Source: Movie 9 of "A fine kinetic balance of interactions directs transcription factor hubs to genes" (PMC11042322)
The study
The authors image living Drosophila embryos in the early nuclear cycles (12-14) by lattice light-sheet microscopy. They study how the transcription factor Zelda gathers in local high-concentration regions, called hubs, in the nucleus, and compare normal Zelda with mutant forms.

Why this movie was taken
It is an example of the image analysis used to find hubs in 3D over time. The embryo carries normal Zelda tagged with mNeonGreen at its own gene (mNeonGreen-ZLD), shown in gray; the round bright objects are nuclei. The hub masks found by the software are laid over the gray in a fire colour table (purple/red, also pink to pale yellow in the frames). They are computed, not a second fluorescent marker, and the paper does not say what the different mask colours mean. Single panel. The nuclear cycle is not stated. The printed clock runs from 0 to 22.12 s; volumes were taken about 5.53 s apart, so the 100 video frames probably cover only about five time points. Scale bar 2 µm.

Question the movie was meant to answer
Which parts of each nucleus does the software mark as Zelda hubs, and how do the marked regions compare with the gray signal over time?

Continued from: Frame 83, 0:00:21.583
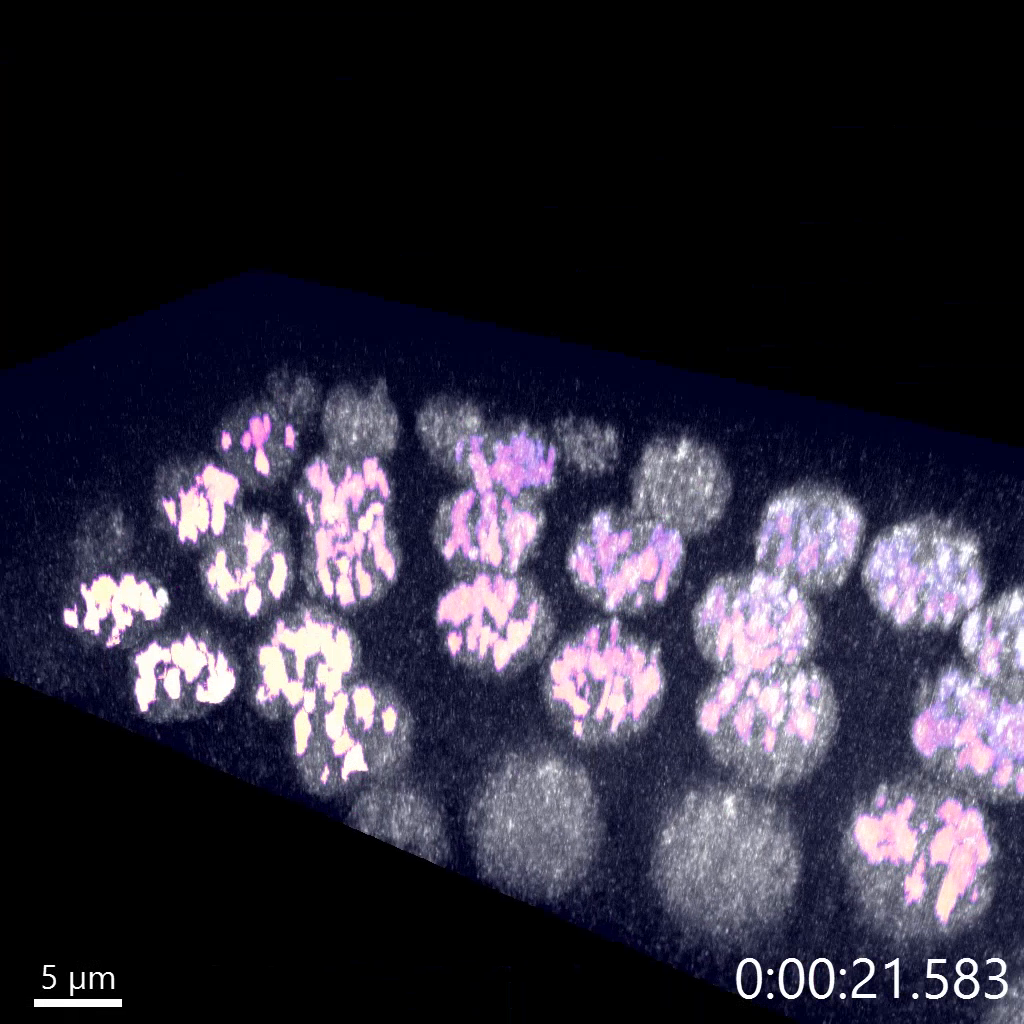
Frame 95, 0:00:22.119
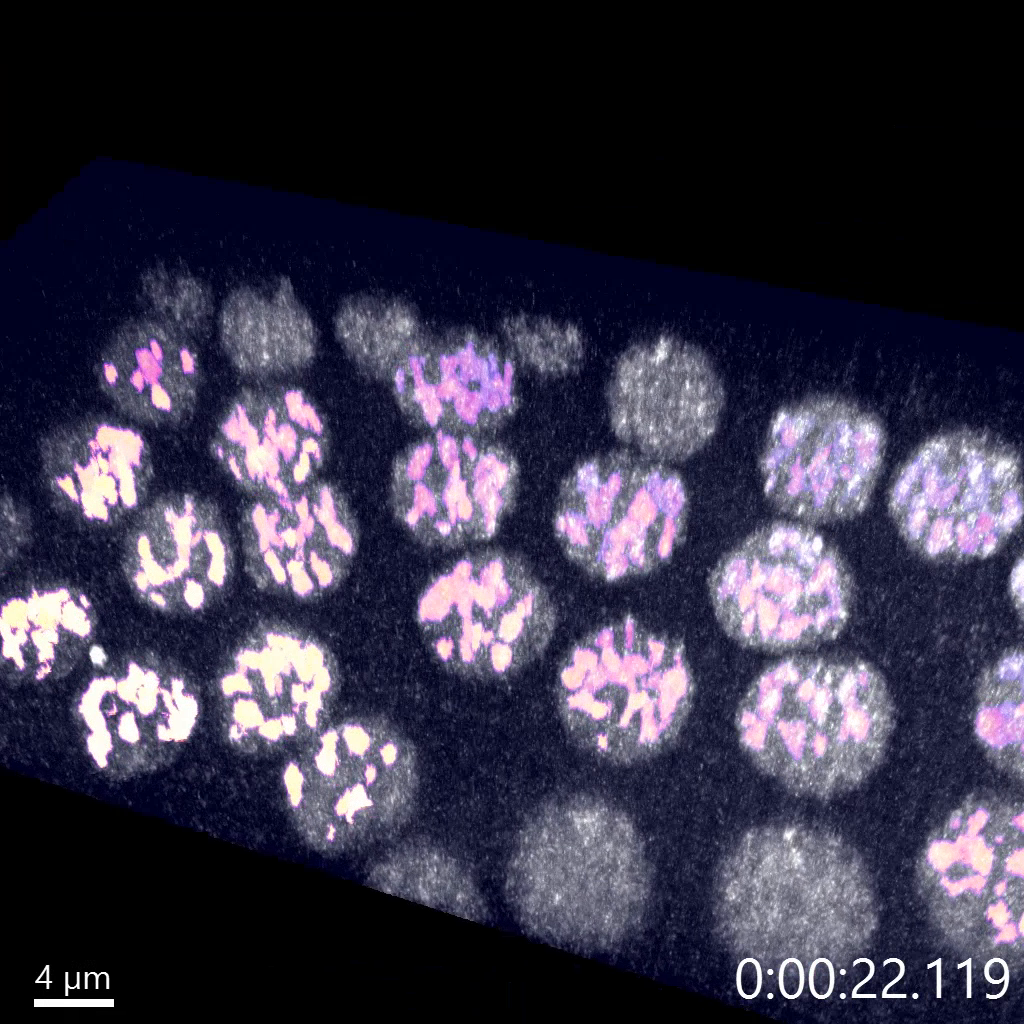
Zelda's hub pattern does not change here. The clock reaches 22.12 s and holds, and the masks keep their arrangement, including the few patches in one far-edge nucleus and a neighbour's arch around a clear centre. With no step like the earlier ones, a fifth volume is not shown; as in the gray-only pass, the clock stops just short of it. This stillness is one snapshot and adds nothing about hub lifetime.

As the view turns toward face-on, the masks in several nuclei spread more evenly across the outline and separate into patches. Part of their one-sidedness therefore lies along the depth axis, as expected from either Rabl organisation or depth-dependent detection; these frames cannot separate the two.

A bright speck between nuclei stays unmasked, suggesting that detection is confined to nuclei. The edge focus in the large unmasked nucleus persists without a mask. All nuclei retain Zelda and remain in interphase.

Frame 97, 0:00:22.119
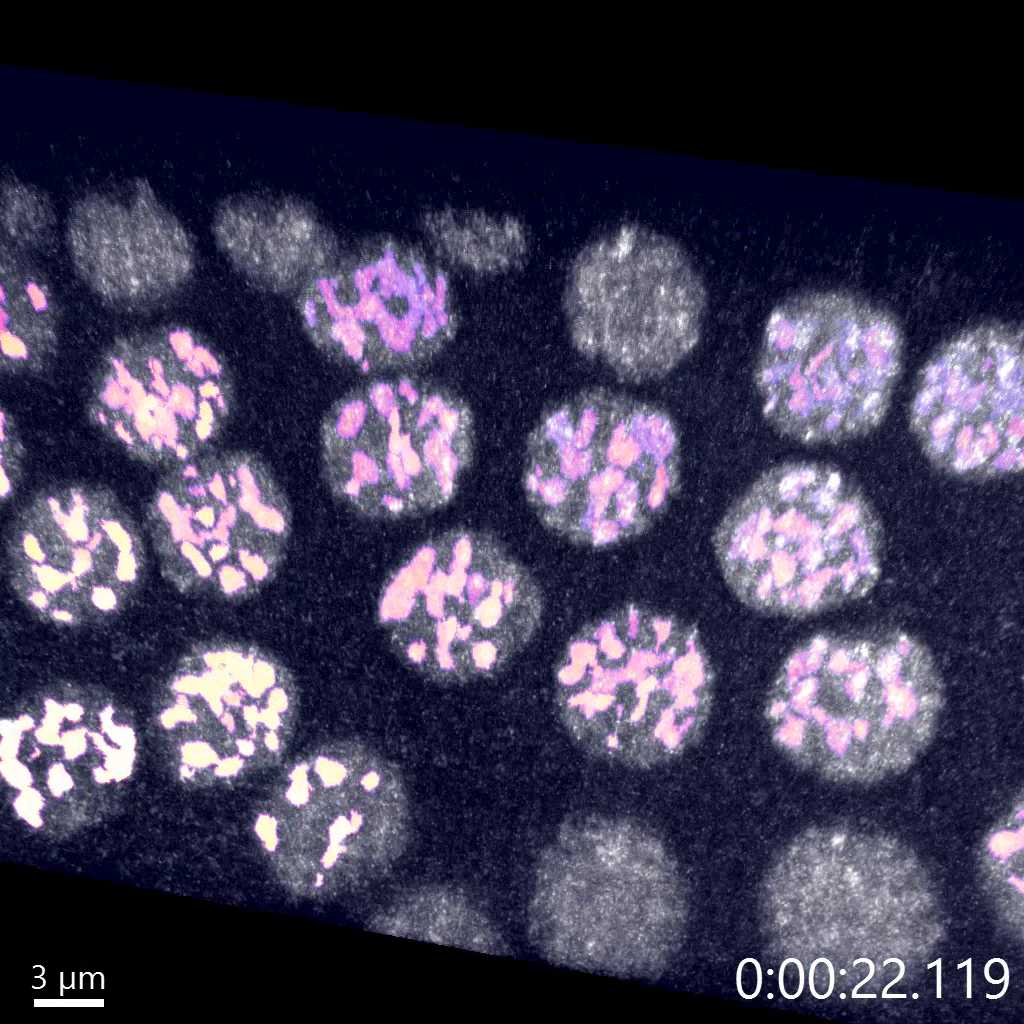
Zelda's hub pattern does not change here: the clock stays at 22.12 s, and the same interphase nuclei are only enlarged and turned closer to face-on. Their apparent growth and separation come from the view.

This angle resolves the marked enrichments better. In one nucleus a branched, nearly continuous mask opens into a fork, a side arc and smaller patches, and a crowded neighbour's mask splits into distinct pieces. Much of the apparent hub joining therefore came from depth overlap and axial blur, although some patches remain broadly connected. In contrast, clear pockets open in a far-edge nucleus and in a strongly labelled one, ringed by marked Zelda. They could be compartments that exclude it, such as nucleoli, but no marker shows this.

Some one-sidedness remains: the strongly labelled nucleus keeps a broad unmarked region opposite its patches, so depth alone may not explain it. The large unmasked nucleus retains its edge focus, again showing that an absent mask does not mean absent Zelda enrichment.

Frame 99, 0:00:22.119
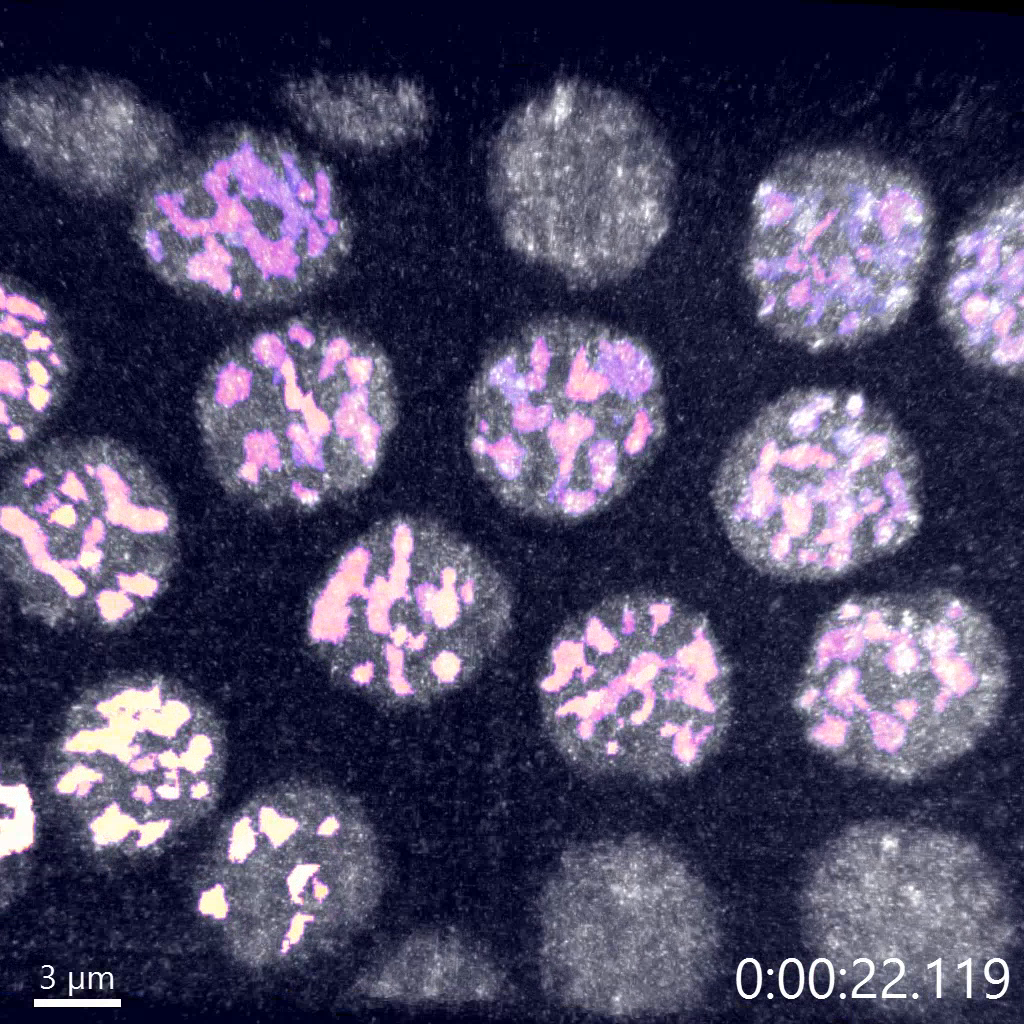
Zelda's hub pattern does not change here: the clock holds at 22.12 s, and the same interphase nuclei are enlarged and turned almost face-on, where depth blur distorts hub shape least.

The marked enrichments keep sorting into two kinds. The forked mask in one nucleus opens into a broad side patch, a central bar and smaller round patches, so depth had exaggerated its joining. Yet several micrometre-long bands remain in a neighbour. Axial blur alone therefore does not explain extended masks: they could be Zelda-rich chromatin stretches, or close hubs merged by the threshold.

The clear pocket in the far-edge nucleus stays open across the tilt, supporting a real Zelda-poor compartment, still unidentified. The pocket in the strongly labelled nucleus is less distinct, so that evidence weakens. This nucleus still has a broad unmarked side that retains diffuse Zelda.

Large unmasked nuclei still show compact foci, so the masks are a selective readout of Zelda enrichment.

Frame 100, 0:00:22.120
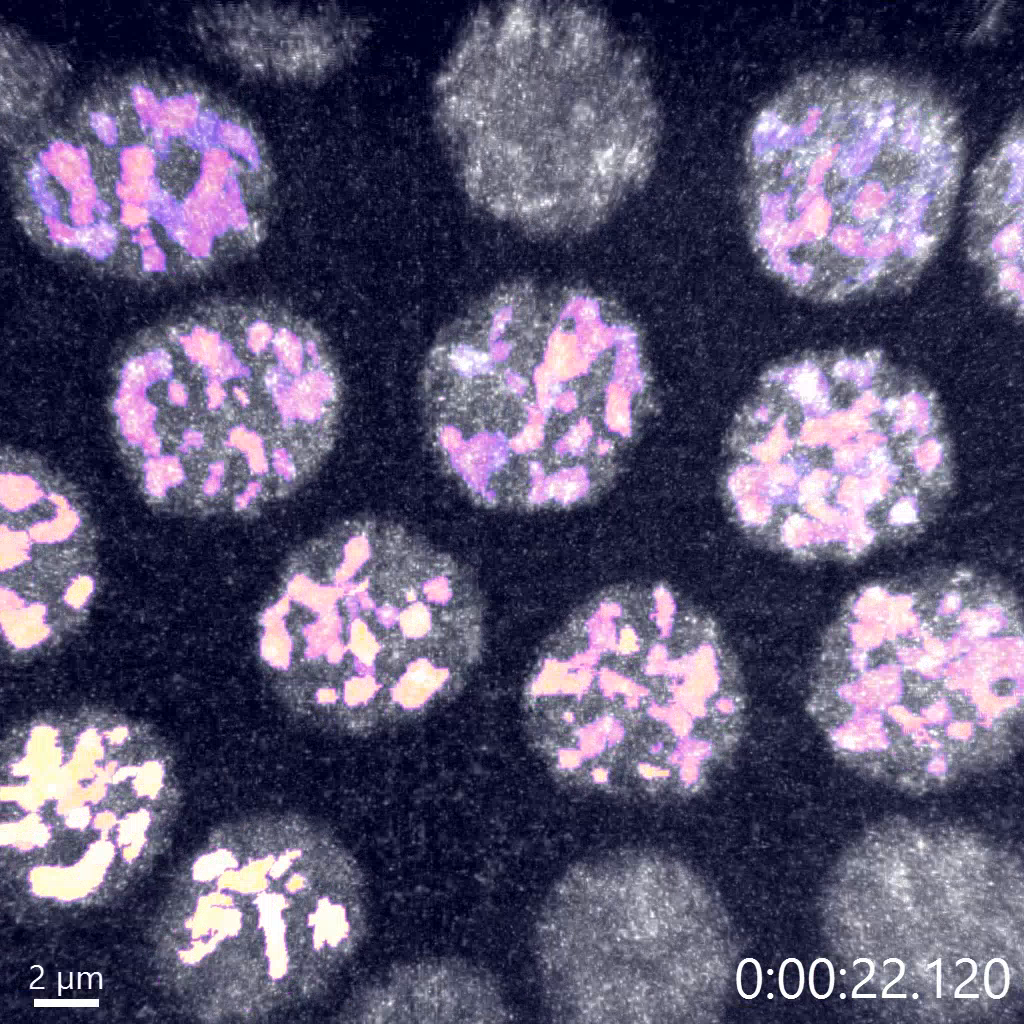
Zelda's marked enrichments are extensively rebuilt here, and the gray granules change with them, so the fifth volume has now appeared. The printed 0.001 s step therefore stands for about 5.5 s of biology, and this is the only view of that volume in the movie.

The nucleus with the long forked central mask now has a peripheral arc, a broad patch on the opposite side and many small pieces between. A neighbour with few patches gains several. The compact focus at one strongly labelled nucleus's edge is no longer obvious, and a bright streak at an unmasked nucleus's rim has gone, so even prominent Zelda sites may disperse or move. Zelda exchange, chromatin motion and noise could each contribute. The view enlarges by about a tenth and turns slightly, but similar changes just before left most patches recognisable, so several-micrometre bands are clearly not stable units.

One clear pocket recurs at a similar place in a nucleus with broad, joined masks, so a Zelda-poor compartment may outlast the hubs around it. Another strongly labelled nucleus now has marked patches reaching into its sparse side, weakening Rabl organisation as a cause.

The nuclei stay about 7 µm across and in interphase, and the excluded ones remain unmasked.

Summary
Zelda, a pioneer factor that binds and helps open chromatin, stays concentrated in about 7 µm interphase nuclei throughout the 22 s recording. The nuclei share one cytoplasm and neither divide nor lose Zelda; their roughly 9 µm spacing fits cycle 13. From 0 s, Zelda forms fine granules and a few bright foci over a diffuse pool, and tilted views place the foci at several depths.

The recording plays first as gray signal, then backwards and forwards with hub masks. Within a volume, masks change only with viewing angle. They rearrange near 5.5, 11 and 16.6 s, and again in the last frame, the only view of the fifth volume. Across a step masks overlap by only about a third, little above chance, against about 0.9 within a volume. The gray granules lose most of their match too, even in unmasked nuclei. Exchange, chromatin motion and imaging noise could all contribute. One compact edge focus recurs in the first four volumes, over 10 s. In other work Zelda molecules stayed bound about 5.6 s on average (PMC6307861), so such a site probably exchanges its molecules, though sparse sampling leaves hub lifetimes uncertain.

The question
The movie answers this largely for one volume. At the switch from gray to masks the view is unchanged, so the two can be compared directly. The software marks many irregular, often joined patches, covering about a third to two-thirds of each analysed nucleus in projection, much broader than the brightest foci. The gray signal is about 10 to 30% brighter inside masks than elsewhere in the same nucleus, whereas rotated masks show almost no difference. Masks leave Zelda-poor pockets largely clear. Masked area does not follow overall Zelda level, suggesting local-contrast detection. Several nearly whole nuclei are never masked despite visible foci, probably through exclusion. The side view shows depth stretching, which exaggerates hub size and joining. Over time, masks and gray signal change together at each new volume. Very bright signal whitens the overlay, so marking of the strongest foci is hard to judge, and mask shade remains unexplained.

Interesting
First, a compact rim focus in an unmasked nucleus is prominent at 0 s but gone by 6.43 s, when the second volume appears, and still not obvious at 22.12 s in nearly the same face-on view. Viewing angle is therefore an unlikely cause, and Zelda may have dispersed or moved at that site, while the recurrent edge focus elsewhere seems to last longer. Confidence is moderate, because noise and display contrast remain possible. Faster fixed-view imaging with a labelled locus and MS2 reporter could test turnover and its link to transcription.

Second, clear pockets bordered by Zelda persist through tilting, and one probably recurs between volumes. They could be forming nucleoli or compact chromatin. Confidence is moderate that they are real but low on identity. Fibrillarin, HP1 and histone markers would distinguish these.

Third, some masks form micrometre-long bands even face-on, yet rearrange within one sampling interval. They could be Zelda-rich chromatin or transiently merged hubs. Confidence is low. Varying the threshold, imaging a uniform nuclear mNeonGreen control, and adding a histone marker would separate biology from segmentation.

